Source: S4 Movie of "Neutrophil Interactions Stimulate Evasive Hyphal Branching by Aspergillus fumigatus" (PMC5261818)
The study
The authors grow hyphae of the mould A. fumigatus in microfluidic devices that confine them to narrow parallel channels, and film how growing hyphae behave when they meet human immune cells, chemical treatments or physical obstacles.

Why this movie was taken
It belongs to the experiments with mechanical obstacles built into the channels, used to test the effect of a physical obstacle separately from immune cells; no neutrophils are described as added here. The hyphae (strain 293) express cytosolic EGFP (green), overlaid on a grey transmitted-light image of the device. Nine horizontal channels are in view, each a row of round chambers joined by narrow passages; one chamber per channel, near the middle of the field, holds a crescent-shaped obstacle. Hyphae enter from the left. In the standard device the channels are 10 µm wide and 10 µm deep and the chambers 50 µm across. Imaged at 37°C with a 10x lens; printed clock 0 to 155 min, about 5 min per frame. Scale bar 100 µm.

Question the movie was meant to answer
How do hyphae grow before, during and after their tips meet a crescent-shaped obstacle?

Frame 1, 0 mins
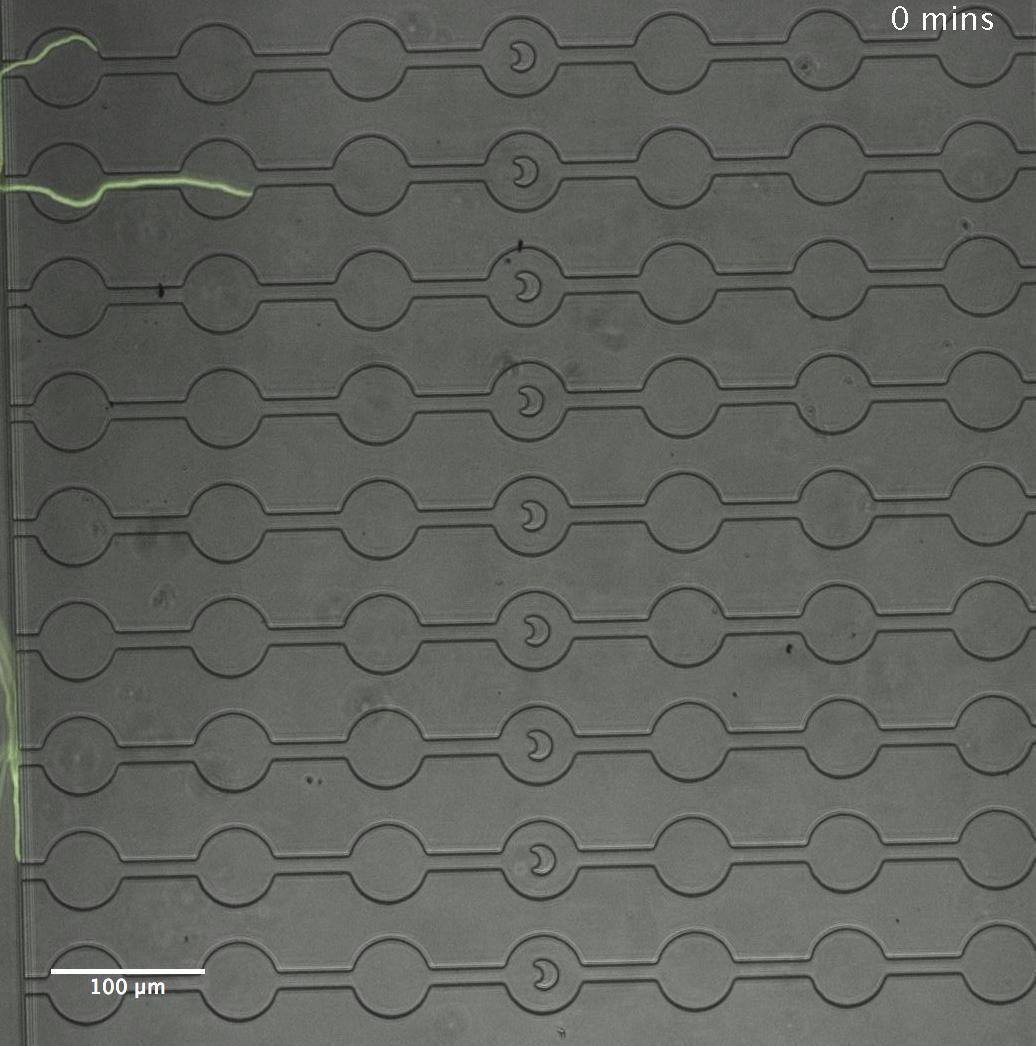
These Aspergillus fumigatus hyphae are tubular cells that extend only at their tips. From work in filamentous fungi generally, the cytoskeleton carries secretory vesicles to an apical organizing centre, the Spitzenkörper, where they deliver membrane and wall-building enzymes. Turgor stretches the newly made, still soft wall, which stiffens behind the apex, so the tube behind keeps its shape and a turn records where the tip has steered. Septa divide the older tube, and branches set up new tips. Cytosolic EGFP fills the living cytoplasm and so traces each hypha and its leading tip; it does not report the wall or the polarity machinery.

The crescents pose a purely mechanical problem: will a blocked tip stall, bend around, or give up dominance to a branch? With no neutrophils described, immune signals should not contribute.

For now the hyphae are still colonizing the device. The top channel's hypha has arched across its first chamber to the far wall. Its neighbour below has followed the first chamber's lower wall, crossed a passage and reached the far side of the second chamber, still roughly 170 µm short of the crescent. Others run along the entrance wall, one ending near the eighth channel's mouth. No tip has met an obstacle, so this is the baseline; growth rate cannot yet be judged.

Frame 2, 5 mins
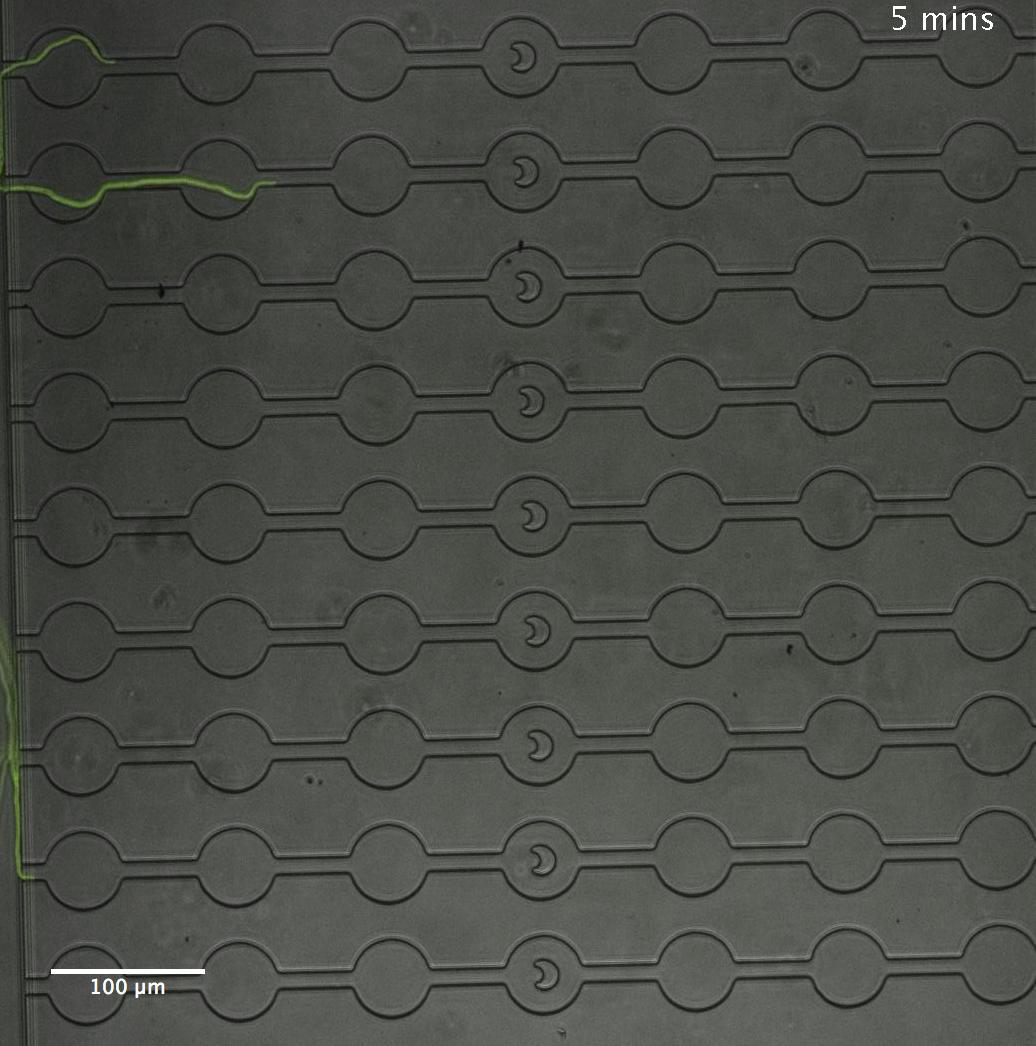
Wall contact is redirecting three tips without stopping them, even before any has reached a crescent. In the top channel, the hypha has followed its first chamber's curved wall down into the next passage. Its neighbour has turned from the far wall of the second chamber into the exit passage, leaving a kink, with its crescent now about 155 µm ahead. The entrance-wall hypha has crossed the eighth channel's mouth and made a near right-angle turn along its lower wall.

Each tip added roughly 14-20 µm, a first estimate of about 3-4 µm/min. The older tubes kept their course, supporting extension at the apex, and no side branch is visible at the bends, so the same tips appear to have turned. In *Neurospora*, a tip sliding along a wall keeps its Spitzenkörper, displaced toward the wall, and recovers its old heading beyond it (PMC6613077); in *Candida* it also shifts toward the contact (PMC4371639). The same may apply here, but the Spitzenkörper is not labelled. A chemical cue from the channels cannot be excluded, but following the walls fits mechanical guidance.

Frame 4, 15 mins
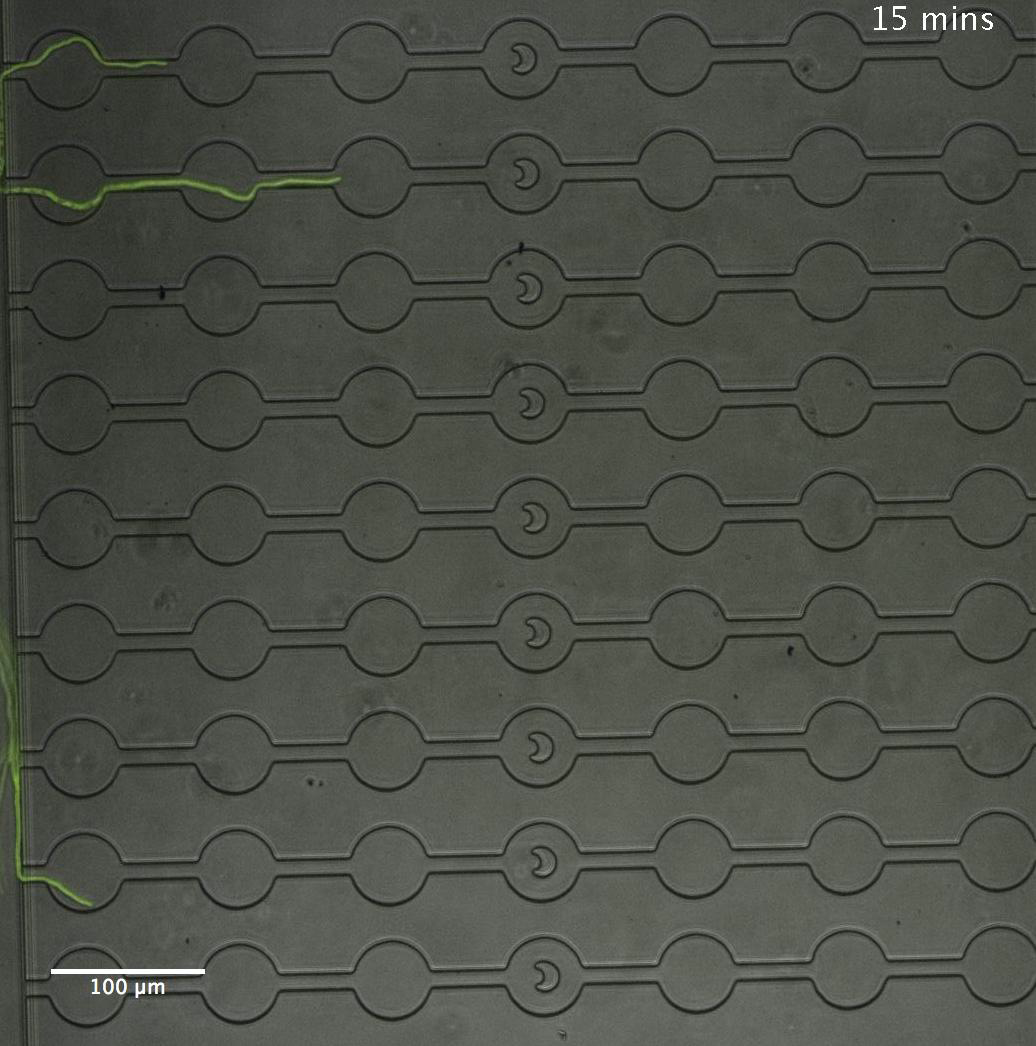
The tips are extending steadily before meeting any obstacle, which gives a usable baseline. The second-channel tip gained about 43 µm in 10 min and has just reached its third chamber, with the crescent about 110 µm ahead. The top tip gained about 33 µm, still within its first passage. Each advanced almost equally in both halves of the interval, suggesting that vesicle delivery and wall building kept pace with expansion. The faster hypha is also thicker and brighter; a wider tube may carry more material to its apex, but two hyphae cannot establish that.

The eighth-channel hypha, growing about 4 µm/min, entered its first chamber and veered diagonally toward the lower wall, which its tip has now nearly reached. It curved across open space, so continuous wall-following does not explain this path. The veer points back toward the heading it held along the entrance wall, which resembles the directional memory known in *Neurospora*, where a deflected tip recovers its old direction once the wall ends (PMC6613077). An unseen contact with the floor or ceiling is also possible. No branches are visible along the tubes in the channels.

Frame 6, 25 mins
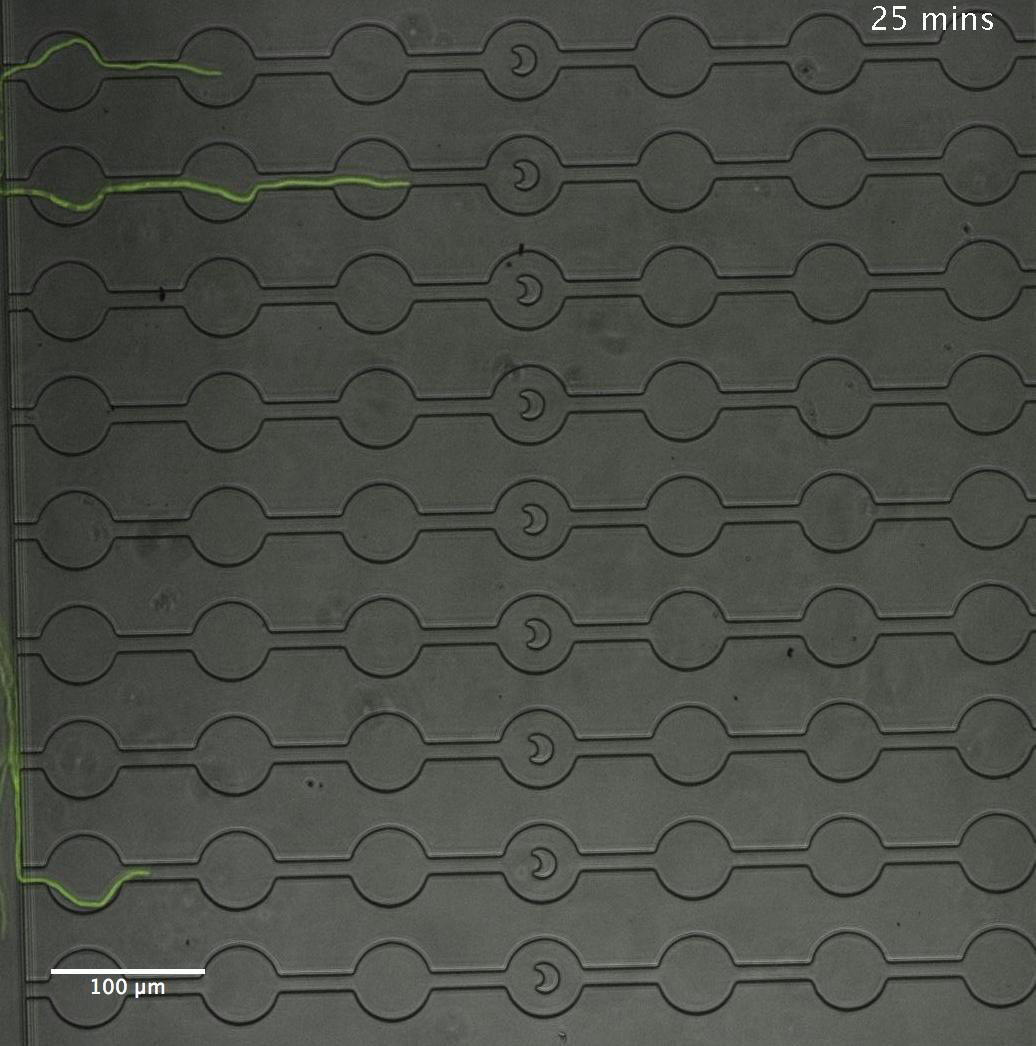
The tips keep a straight heading while unobstructed and turn only where something meets them. The second-channel hypha crossed its third chamber almost straight from entrance to exit, without following either curved wall. Its apex probably stayed centred on the same axis, because nothing deflected it. It is now at the exit passage, about 65-70 µm short of the crescent, so at its steady rate of about 4.4 µm/min contact could come in roughly 15 min.

The eighth-channel tip did meet its chamber's lower wall. It ran along it briefly, curved up and levelled off inside the next passage. It added about 45 µm with no obvious slowing, so a glancing contact seems to redirect growth without costing speed. The top tip gained about 36 µm and has entered its second chamber, still without wall contact there.

No branches are visible along these tubes. Shallow wall contact is a milder test than the crescent, whose hollow side faces the oncoming tips.

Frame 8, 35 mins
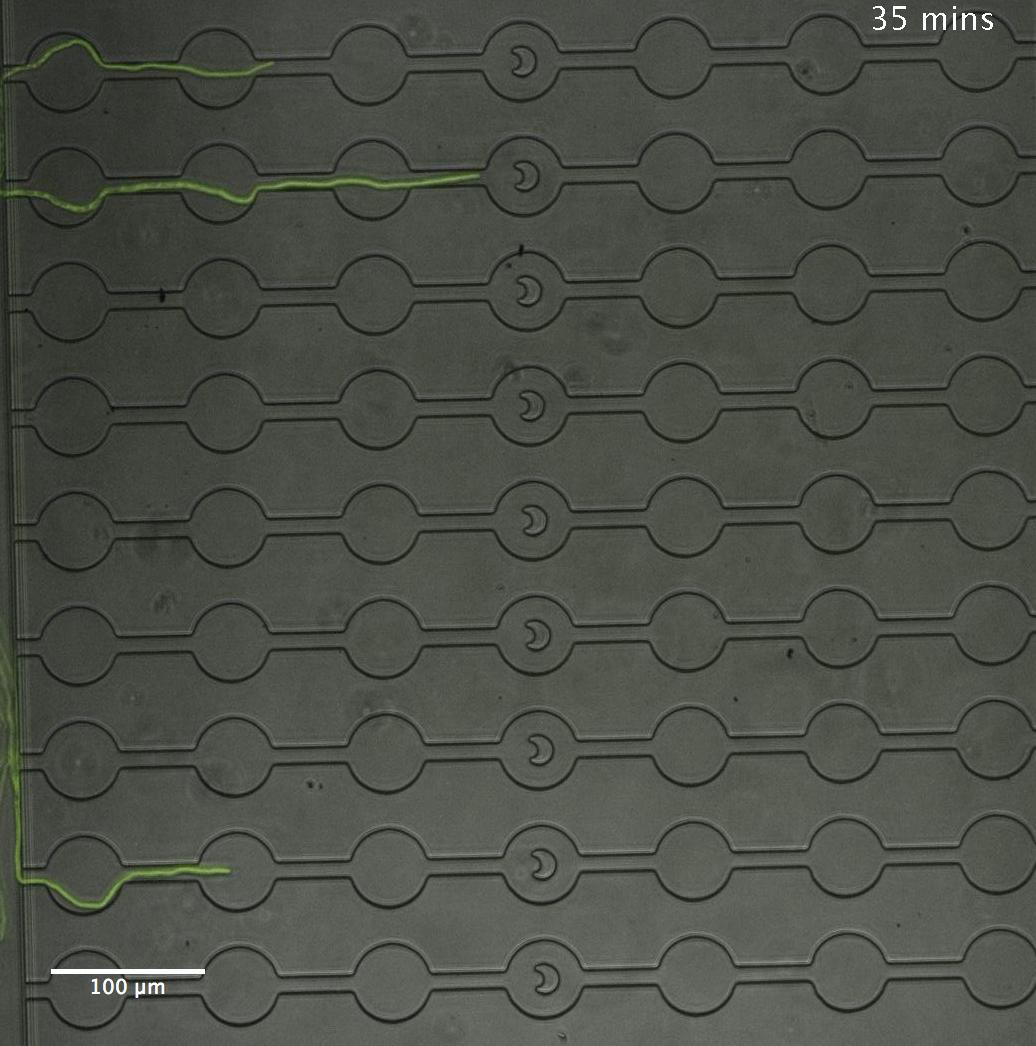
The leading tip is now lined up for a nearly head-on collision. The second-channel hypha has grown through the passage to the mouth of the crescent chamber, aimed at the hollow, with about 20 µm left to the crescent's horns. It added about 46 µm, split evenly between the two halves of the interval, so it shows no sign of sensing the obstacle from a distance. Contact should come in about 5 min.

The eighth-channel tip gained about 52 µm, slightly more than before, and is crossing its second chamber straight through open space. Its earlier wall contact left no lasting slowdown; the apical vesicle supply probably recovered fully or was never interrupted.

The top tip gained about 36 µm. Drifting slightly downward, it reached the lower edge of its chamber's exit and bent up into the passage without losing speed, another mild deflection. No side branches are visible in the channels, so each apex remains the only visible growth site on its tube there.

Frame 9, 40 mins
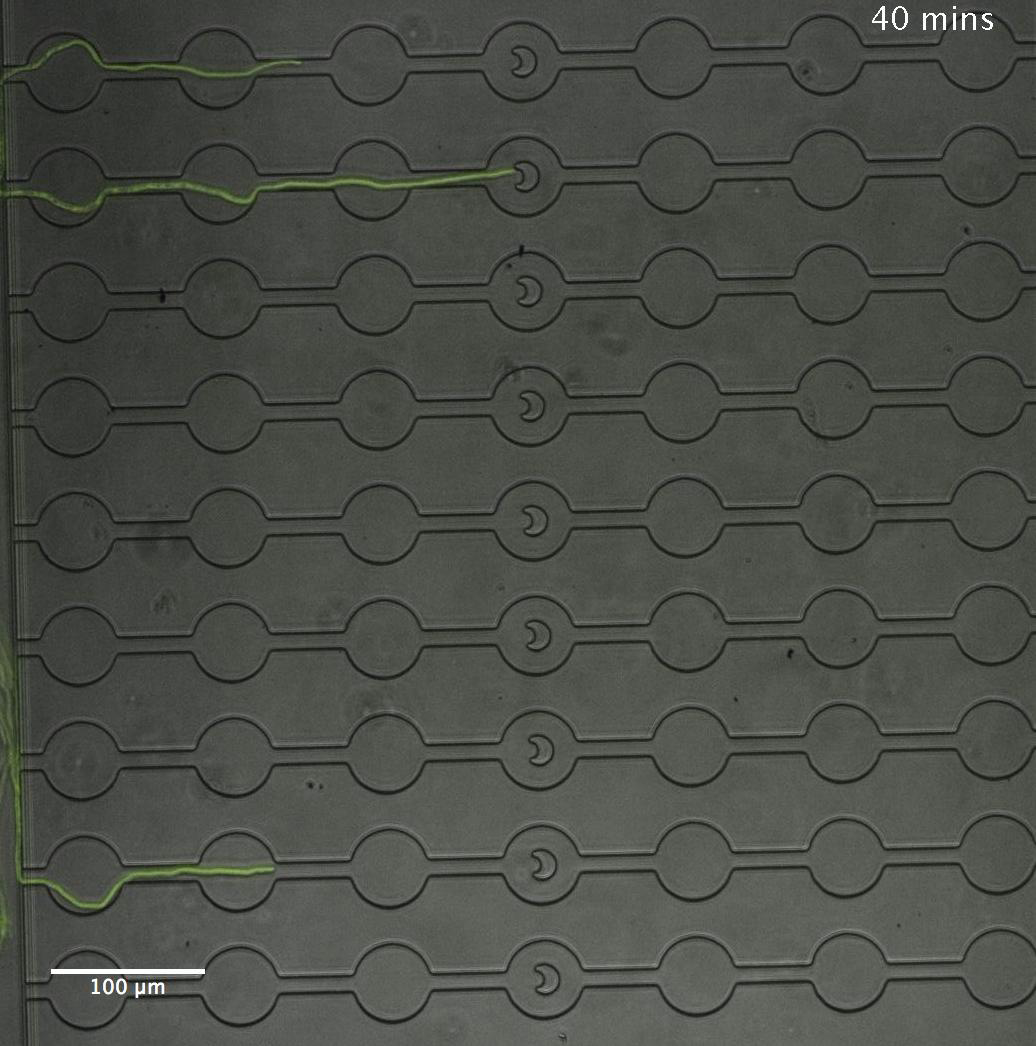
The leading hypha has reached its crescent at full speed. Its apex added about 22 µm, still about 4.5 µm/min, and now lies at the mouth of the hollow, beside the upper horn. Contact is imminent or just beginning, but at this resolution I cannot tell whether the apex is already touching. The tube shows no bend or swelling, and the tip did not slow on approach. That argues against the apex sensing the obstacle remotely; polarized secretion probably continues on its existing axis until the wall is physically loaded.

The eighth-channel tip gained about 29 µm, or 5.8 µm/min, and crossed its second chamber straight to the exit. It has sped up since its wall contact and now outpaces the second-channel hypha, probably as the supply of material to the apex rises, although the cause is not visible. The top tip gained about 18 µm along its passage, close to its usual rate. No side branches are visible in the channels.

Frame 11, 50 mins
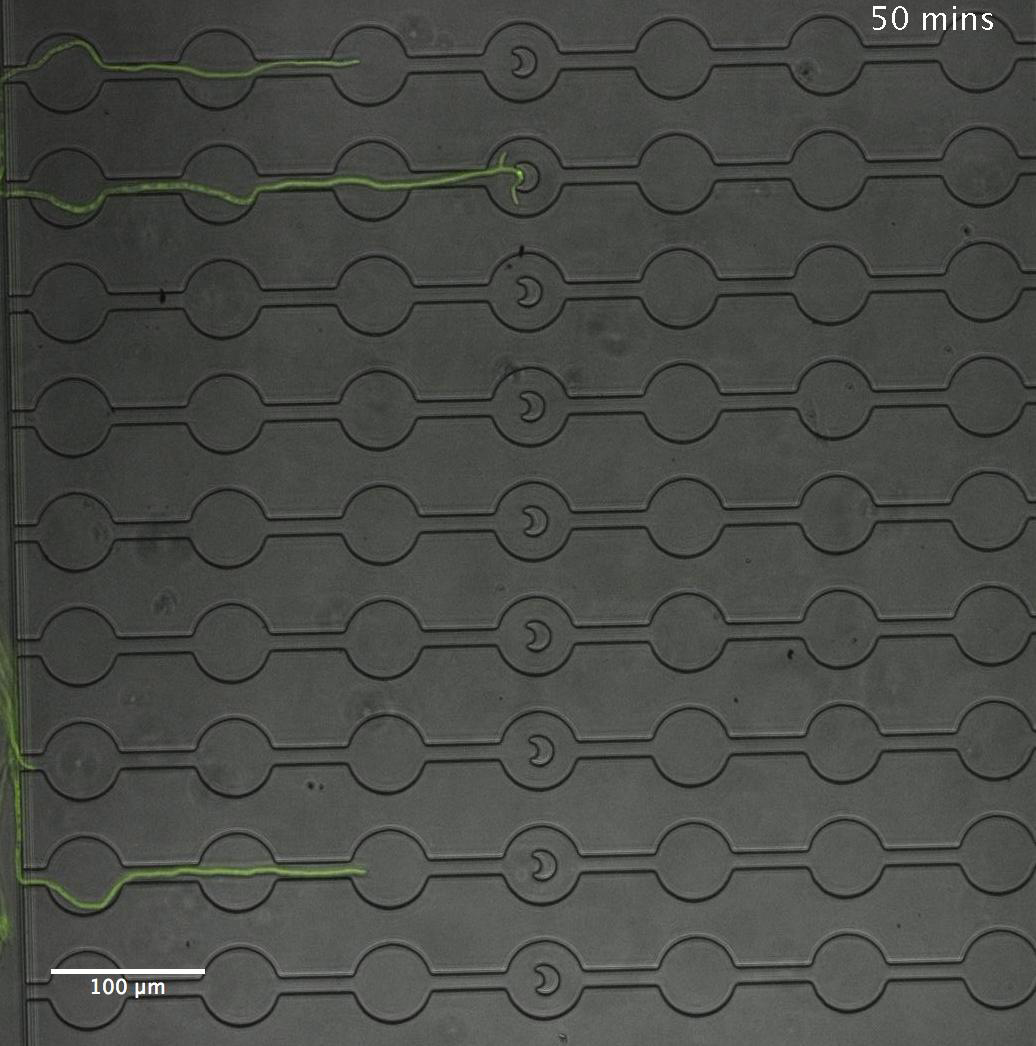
The crescent has stopped the second-channel hypha's forward advance, and within minutes two growth axes have replaced one. By 45 min the tip had entered the hollow and hooked downward, adding about 13 µm around the bend, of which only about 6 µm was forward, against its usual 22. Over the same 5 min the tube just behind bowed upward by about 3 µm, although the part farther back stayed put. The blocked apex was evidently still extending and thrusting its own tube back; in *Candida*, blocked hyphae that are not held fast also bend behind the tip (PMC4371639).

By 50 min one process, about 10 µm long, rises from the tube just behind the upper horn, near the crest of the bow, and another runs from the hollow past the lower horn. The upper one is a new lateral branch; the lower is probably the hooked tip continuing. Near-perpendicular collisions also make *Neurospora* tips split (PMC6613077).

Shallow wall contacts produced no visible branches, so branching probably needs the apex to be trapped. The two processes' combined length matches unobstructed growth, hinting that material supply continued.

The unobstructed eighth-channel tip gained about 59 µm and the top one about 37 µm, unbranched. Another hypha is entering the seventh channel.

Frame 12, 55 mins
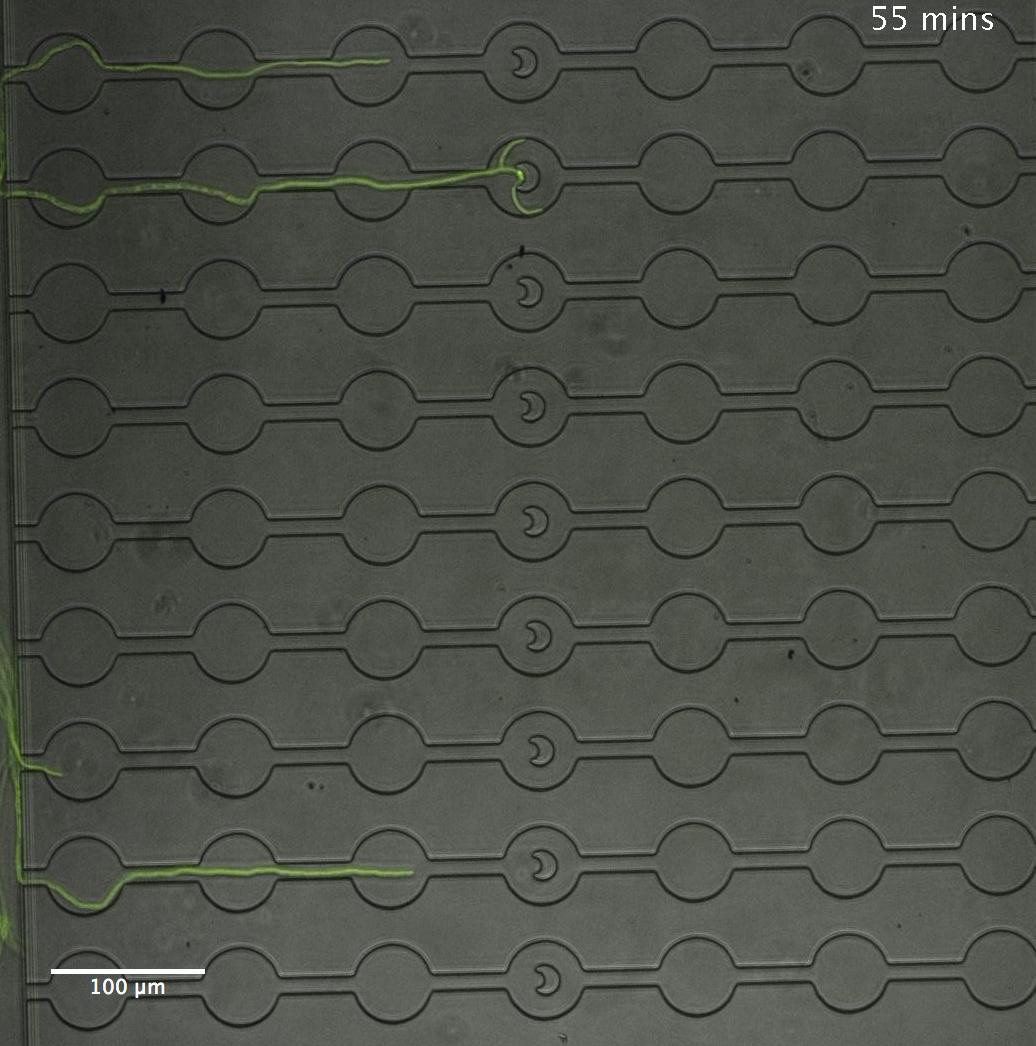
The blocked hypha now advances with two active tips, one on each side of the crescent. The upper branch gained about 16 µm and the lower process about 18 µm. Each first grew toward its side of the chamber, then curved forward close to the outer wall, repeating the mild wall deflection seen earlier. Neither has passed the crescent yet, and neither has stalled or clearly become dominant.

Each tip runs at roughly 3.5 µm/min, slower than the parent's 4.5, but together they make about 7 µm/min of new tube, more than the single apex did. Both tubes are visibly thinner than the parent, so the longer total length need not mean more cytoplasm or wall. Material from the long tube behind probably feeds both sites, so blocking one apex seems to have shared out growth rather than stopped it. A bright spot of EGFP remains in the hollow, probably cytoplasm in the trapped bend, with no visible advance there.

The eighth-channel tip gained about 31 µm and the top one about 20 µm, both unbranched and about 80 µm from their crescents. The seventh-channel tip has entered its first chamber.

